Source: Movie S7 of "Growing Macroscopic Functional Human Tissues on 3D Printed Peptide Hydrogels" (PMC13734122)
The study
The authors 3D-print hydrogels from a synthetic self-assembling peptide called K2, whose nanofibres line up along the print path, and use them as scaffolds on which to grow human pluripotent stem cell-derived tissues, including heart and nerve tissue.

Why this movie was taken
It is part of the tests of cardiac tissue. Cardiomyocytes made from human pluripotent stem cells were seeded on a printed, compact plus-shaped K2 hydrogel. Part of the construct is in view. The image appears to be ordinary transmitted light in a single panel; no fluorescent marker is mentioned, so the yellow-green tones are not a reporter. Time since seeding, frame interval, playback speed and scale are not given. A companion movie shows the same kind of cells on tissue culture plastic.

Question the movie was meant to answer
What, if anything, do the cells and the hydrogel do over time, and how does this compare between parts of the construct?

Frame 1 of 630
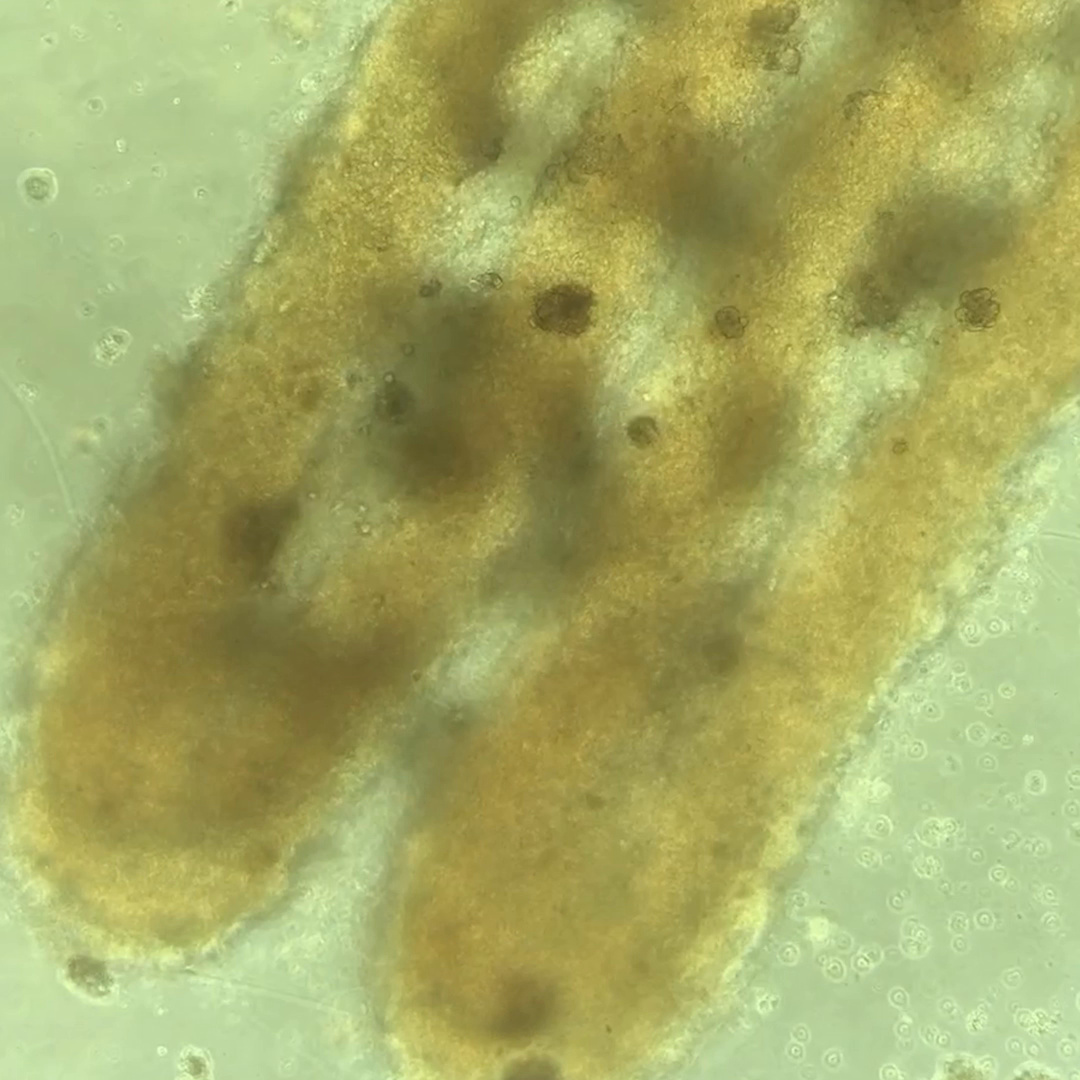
Cardiomyocytes derived from human pluripotent stem cells are sharing a construct with a soft, printed peptide gel, and the film can test whether they pull on it and whether they do so together. In such cells generally, spontaneous depolarisation opens L-type calcium channels, calcium released from the sarcoplasmic reticulum lets myosin pull on actin, and calcium reuptake allows relaxation. Gap junctions pass the depolarisation between neighbours, while integrin adhesions can transmit force to the matrix. A compliant gel could therefore move with each beat and recoil, and aligned K2 nanofibres might guide the direction of pull.

Here the gel forms adjoining printed strands with rounded free ends, separated by a cleft and by paler gaps further in. Compact clusters with lobed, cell-sized outlines sit on or in the strands, probably cardiomyocyte aggregates. The broader, blurred dark patches may be thicker tissue or clusters out of focus, though folded or denser gel would also absorb light. Many rounded single cells lie on the dish beside one strand, apparently poorly spread, either unattached or dying.

A single still cannot show beating, so contraction and coupling remain open. Rhythmic displacement shared by separate clusters and gel would indicate coordinated, force-transmitting tissue; isolated twitching would suggest unconnected pacemaking groups.

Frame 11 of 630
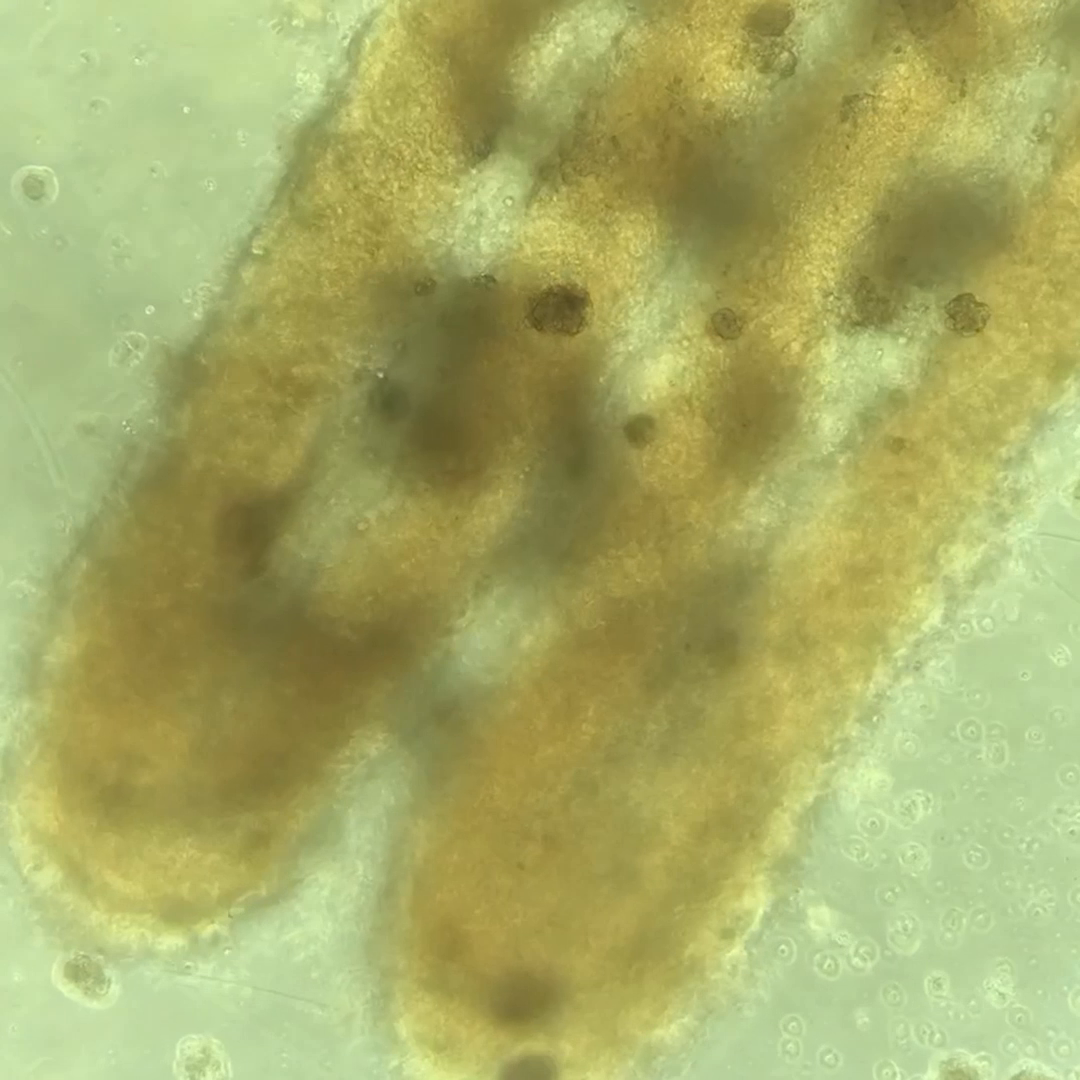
The construct deforms for the first time, probably through an active cardiomyocyte contraction, although one displacement does not yet establish a heartbeat. It starts abruptly, just after three nearly unchanged frames, and none of the inward pull has reversed by now. Myosin-driven shortening, passed through adhesions into the soft gel, could do this.

The movement is uneven. The rounded strand ends draw toward the interior, the outer tip about twice as far as the inner one, and far more than the slight shift of the dish itself. A sharply outlined aggregate deep in the inner strand shifts the other way, toward the tips and the cleft, while the broad dark patch beside it moves in a different direction again, so simple sideways drift cannot explain everything. Some loose cells also shift toward the construct, perhaps carried by displaced medium.

Fine cell outlines blur in the strands as loose cells on the dish change contrast too. A refocus therefore contributes, alongside tissue moving out of plane. Recoil and repetition are needed to confirm beating and to test whether both strands share it.

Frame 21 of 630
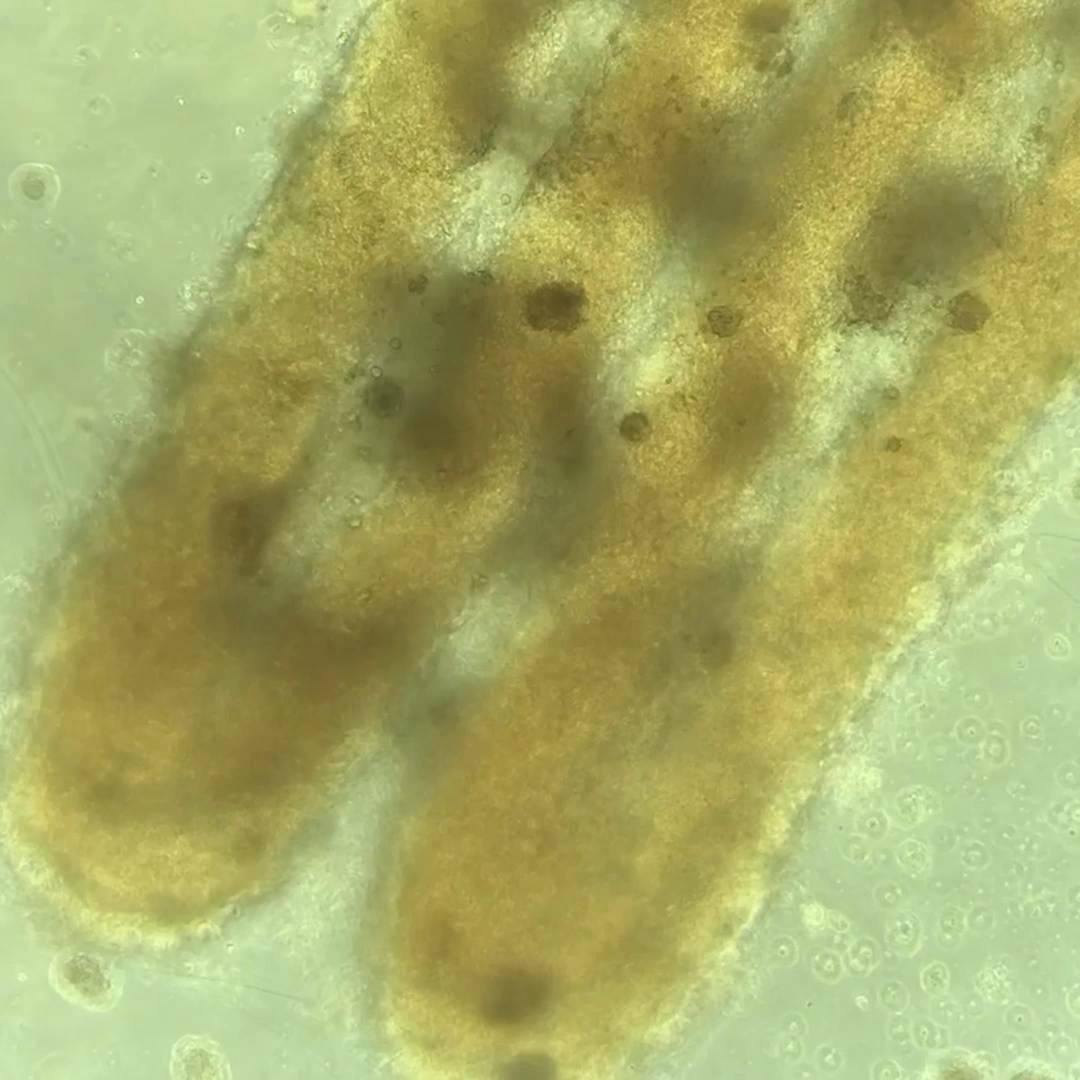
The construct is still being displaced relative to the dish, probably by continuing cardiomyocyte pull, but it gives no clear beat yet. Several aggregates in the middle of the gel move together toward the outer strand. The inner strand's free end also moves that way, into the cleft, while most loose cells beside the construct barely shift. Whole-field drift therefore cannot account for the movement. Much of it comes early in the interval, and the later small back-and-forth shifts are too slight to establish recoil.

The aggregates' shared direction suggests that the gel links them mechanically. It does not show electrical coupling, because one contracting region could drag passive neighbours.

Small round cells in the pale gaps become distinct while some larger aggregates lose their crisp lobes. A changing focal plane or vertical tissue movement could do this, so the sharper cells are not new arrivals. Passive settling of the soft gel also remains possible.

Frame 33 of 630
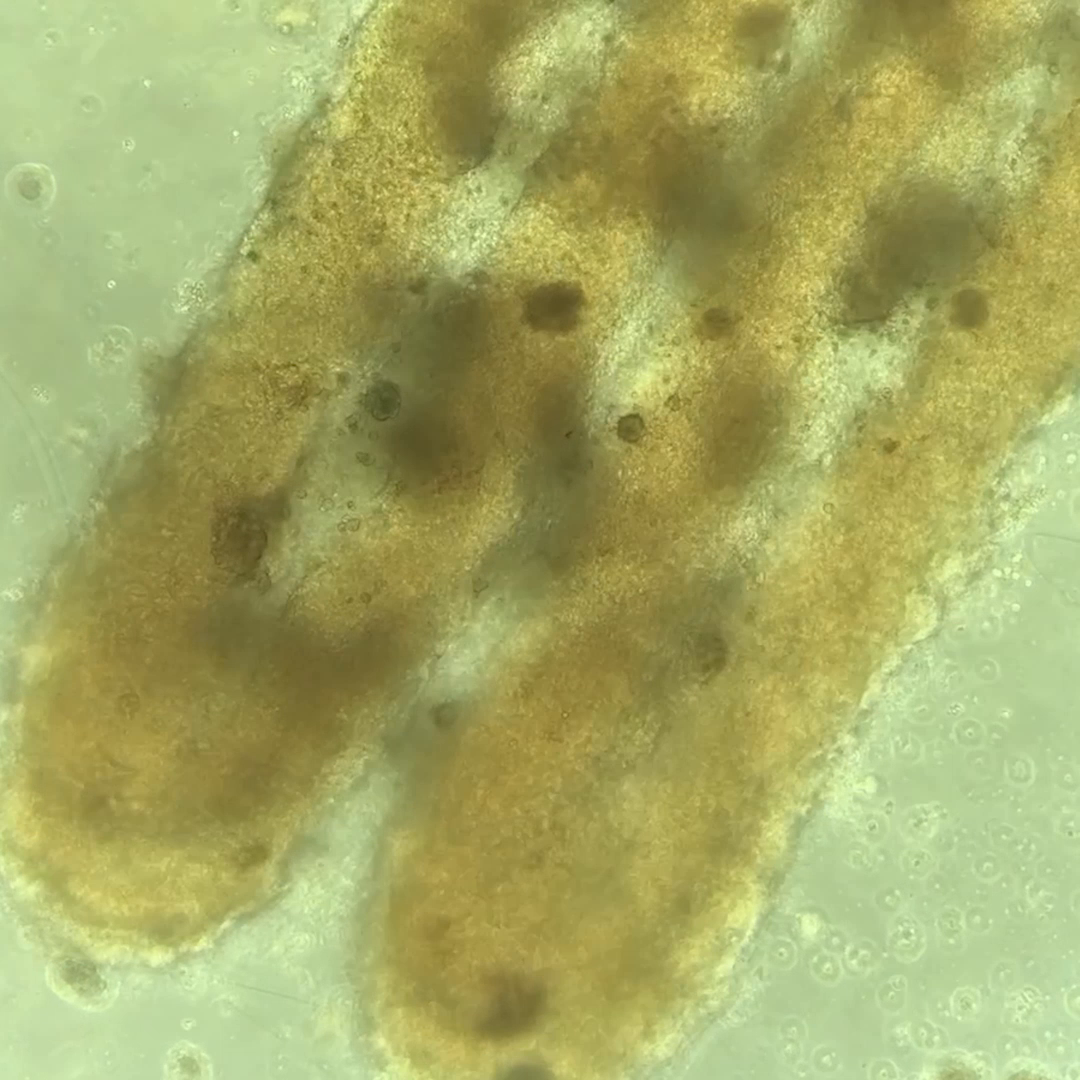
The free ends of both strands extend back away from the interior, so the gel recoils as cardiomyocyte tension falls and a first pull-and-release is nearly complete. The outer strand's tip regains almost all of the distance it was pulled and again overlaps a loose cell lying beside it, and the aggregate near the inner tip returns to about its starting place. Aggregates in the middle of the gel move much less lengthwise, so the tips lengthen relative to the interior.

Most of the return comes early, in the few frames after the hold ends, and then it slows. That course, ending close to the starting position, fits muscle relaxation with viscoelastic recoil better than passive settling. The sideways shift toward the outer strand has recovered only partly.

The large outer-strand aggregate and the one in the cleft sharpen as the tips extend. Loose cells on the dish now keep a steady contrast, so the tissue itself is probably returning toward the focal plane. The dish image moves sideways slightly, too little to explain the extension. One cycle is not yet a rhythm, and coupling between strands remains untested.

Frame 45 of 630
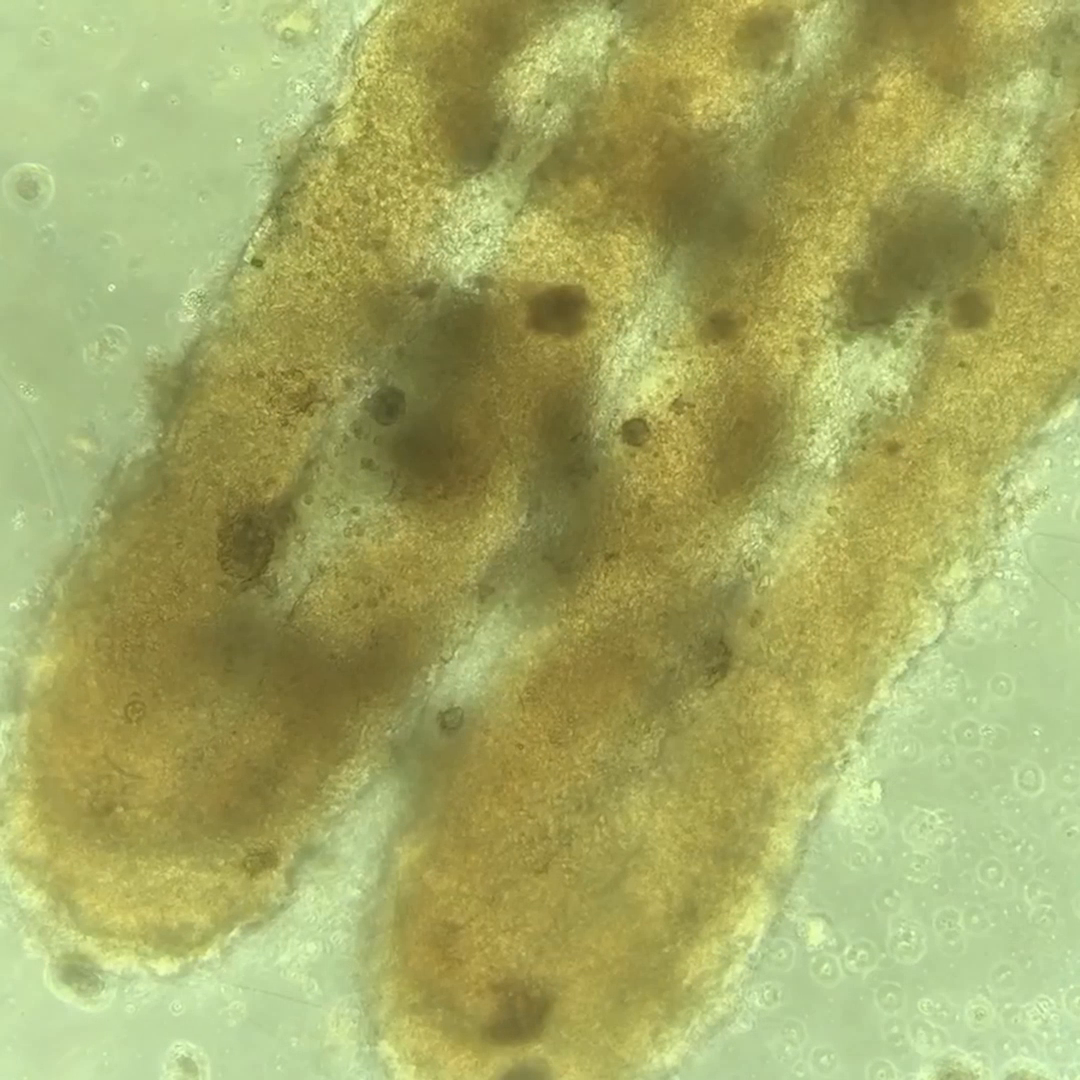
The construct relaxes between contractions, and the movement now is the last of its sideways recoil rather than a new pull. Both free ends stay fully extended throughout, only creeping a little further outward, so there is no sign that cardiomyocytes are loading the gel.

Aggregates in the gel's middle stay nearly still, then shift together about two-thirds of the way through the interval and hold. They move toward the inner strand, undoing their earlier shift toward the outer strand. Aggregates in both strands and the cleft, and the strand ends, share this direction; those farther up the inner strand follow less far. Stored elastic strain released late, or the soft construct rocking back on the dish, could do this, and mechanical linkage through the gel would explain the shared motion without electrical coupling. Loose cells beside the outer strand stay almost in place.

The large outer-strand aggregate, the cleft aggregate and the gel texture come to their sharpest as others blur. Dish cells keep their contrast, so this is vertical movement of the tissue rather than refocusing. One pull and release is now complete, but repetition is still needed to show rhythmic beating.

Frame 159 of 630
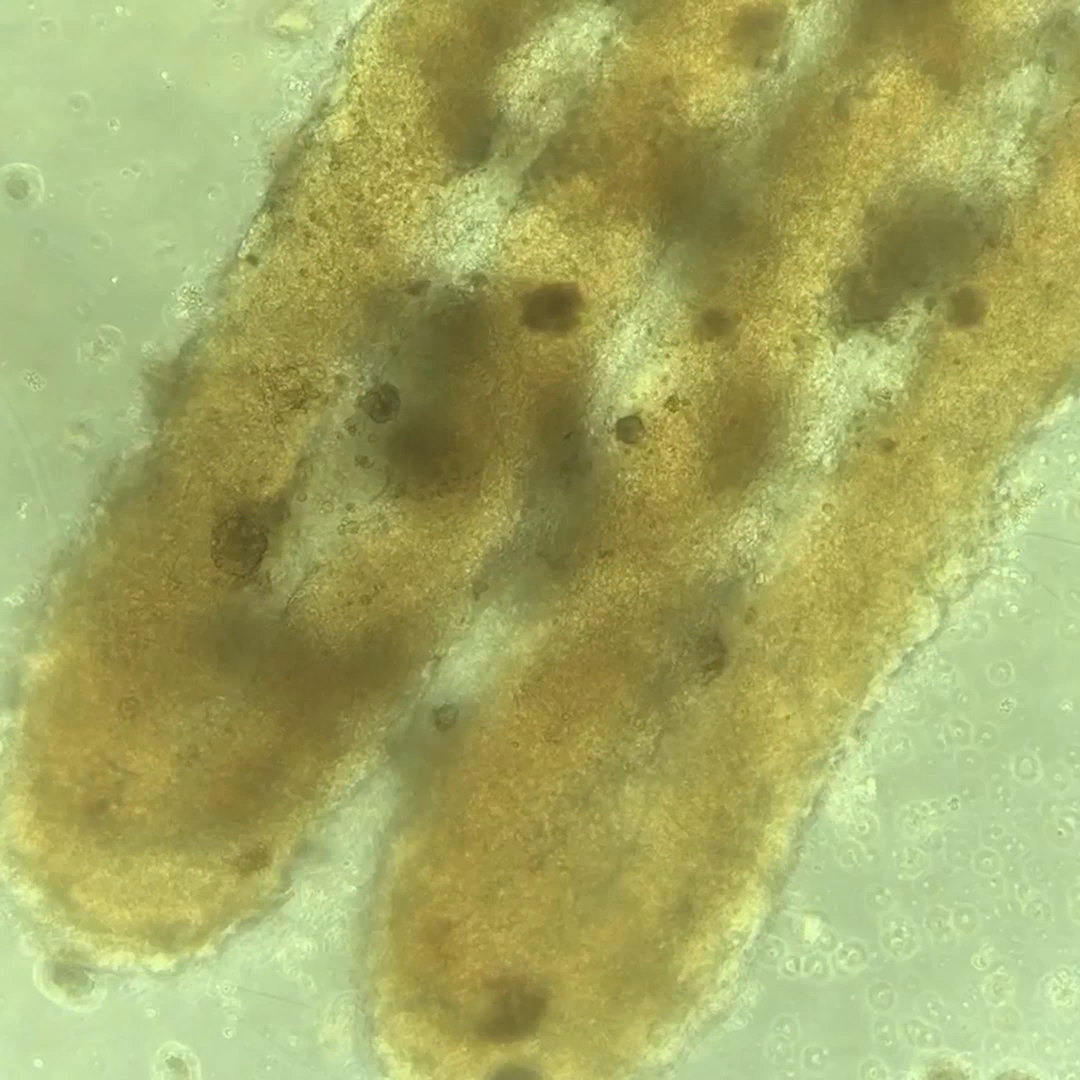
The construct is beating: its cardiomyocytes pull the gel inward, then release it, and three full beats occur in this interval, about 40 frames apart. In the latest cycle it rests nearly still, then the free ends of both strands and the aggregates near them draw toward the interior within about a sixth of the cycle, stay drawn in for a similar time or longer, and have recovered most of that displacement by now. Nearby dish cells, including the one under the outer tip, hold their places in this beat, so this is deformation of the construct. Myosin shortening followed by calcium reuptake and elastic recoil of the gel fits best.

Aggregates blur or sharpen with the pull and largely revert, so the tissue probably also tilts or lifts. Both strands move in phase, which fits a shared pacemaker, but a single contracting region dragging its neighbours remains possible.

Between beats the tissue looks unchanged: the net sideways shift, made early in the interval, includes the dish cells, so it is mostly stage drift, with no visible compaction or tearing.

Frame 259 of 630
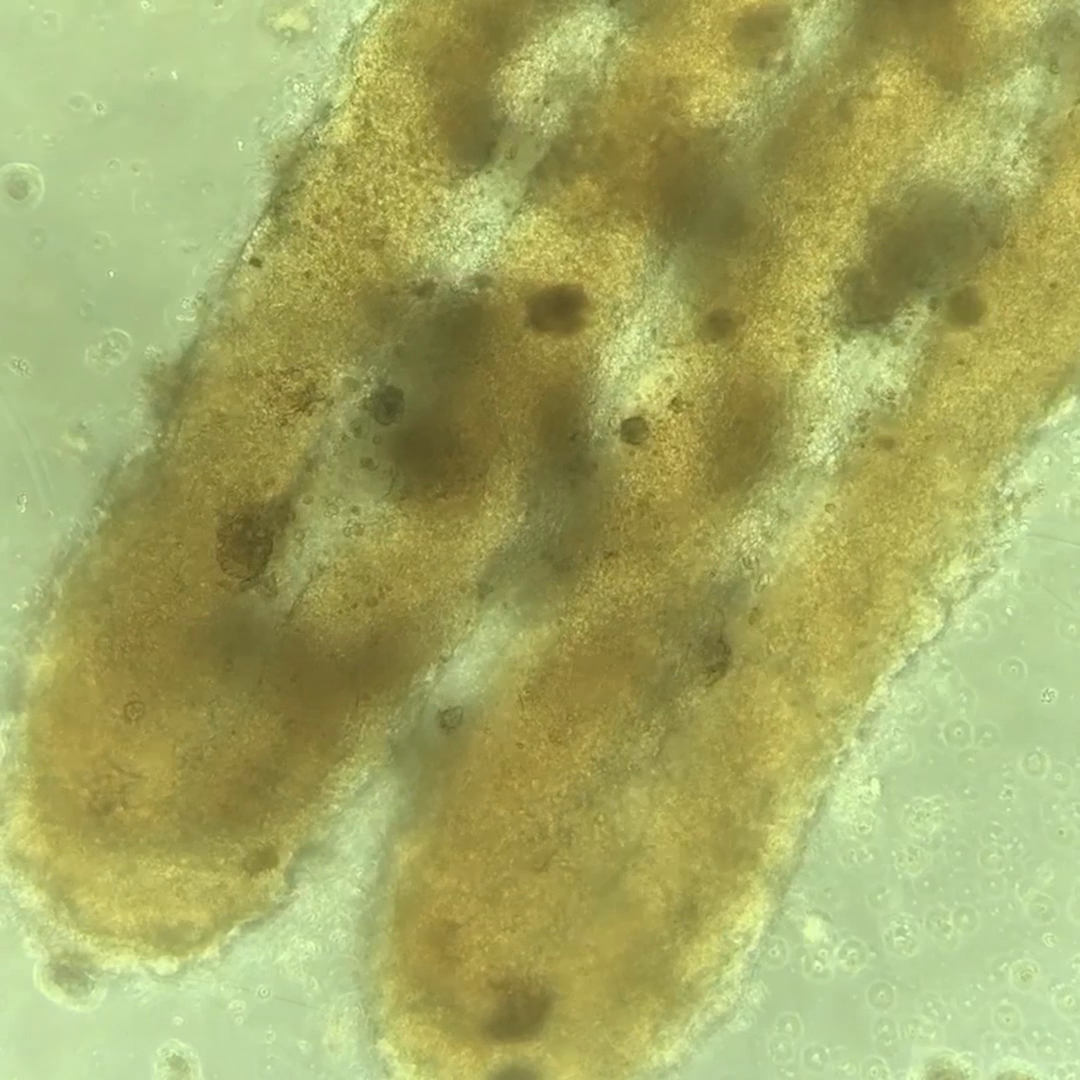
The cardiomyocytes keep beating and pull harder than before: in the two beats completed here the free ends travel roughly a third farther than in the first few. The cells have stayed excitable and attached firmly enough to deform the gel. In the latest complete beat both free ends draw toward the interior within about the first quarter of the cycle, then slide back over a longer time and come to rest; the next pull is only starting now. Fast shortening with slower recovery is expected if myosin loads the gel quickly, while calcium reuptake and the gel's viscoelastic recoil set the release.

The outer strand's end travels farthest, perhaps because free ends are less constrained, while an aggregate deep in the inner strand shifts mainly sideways toward the centre. During the pull, the large outer-strand aggregate blurs as a small central one sharpens, and both reverse on release, so the tissue also moves vertically.

Aggregates in the outer strand and centre now rest slightly nearer the inner strand, while several dish cells stay put. The shift persists when rest phases are compared, so it is a small slide or relaxation of the construct rather than stage drift. No compaction or tearing is evident, and shared timing still cannot separate electrical coupling from mechanical dragging.

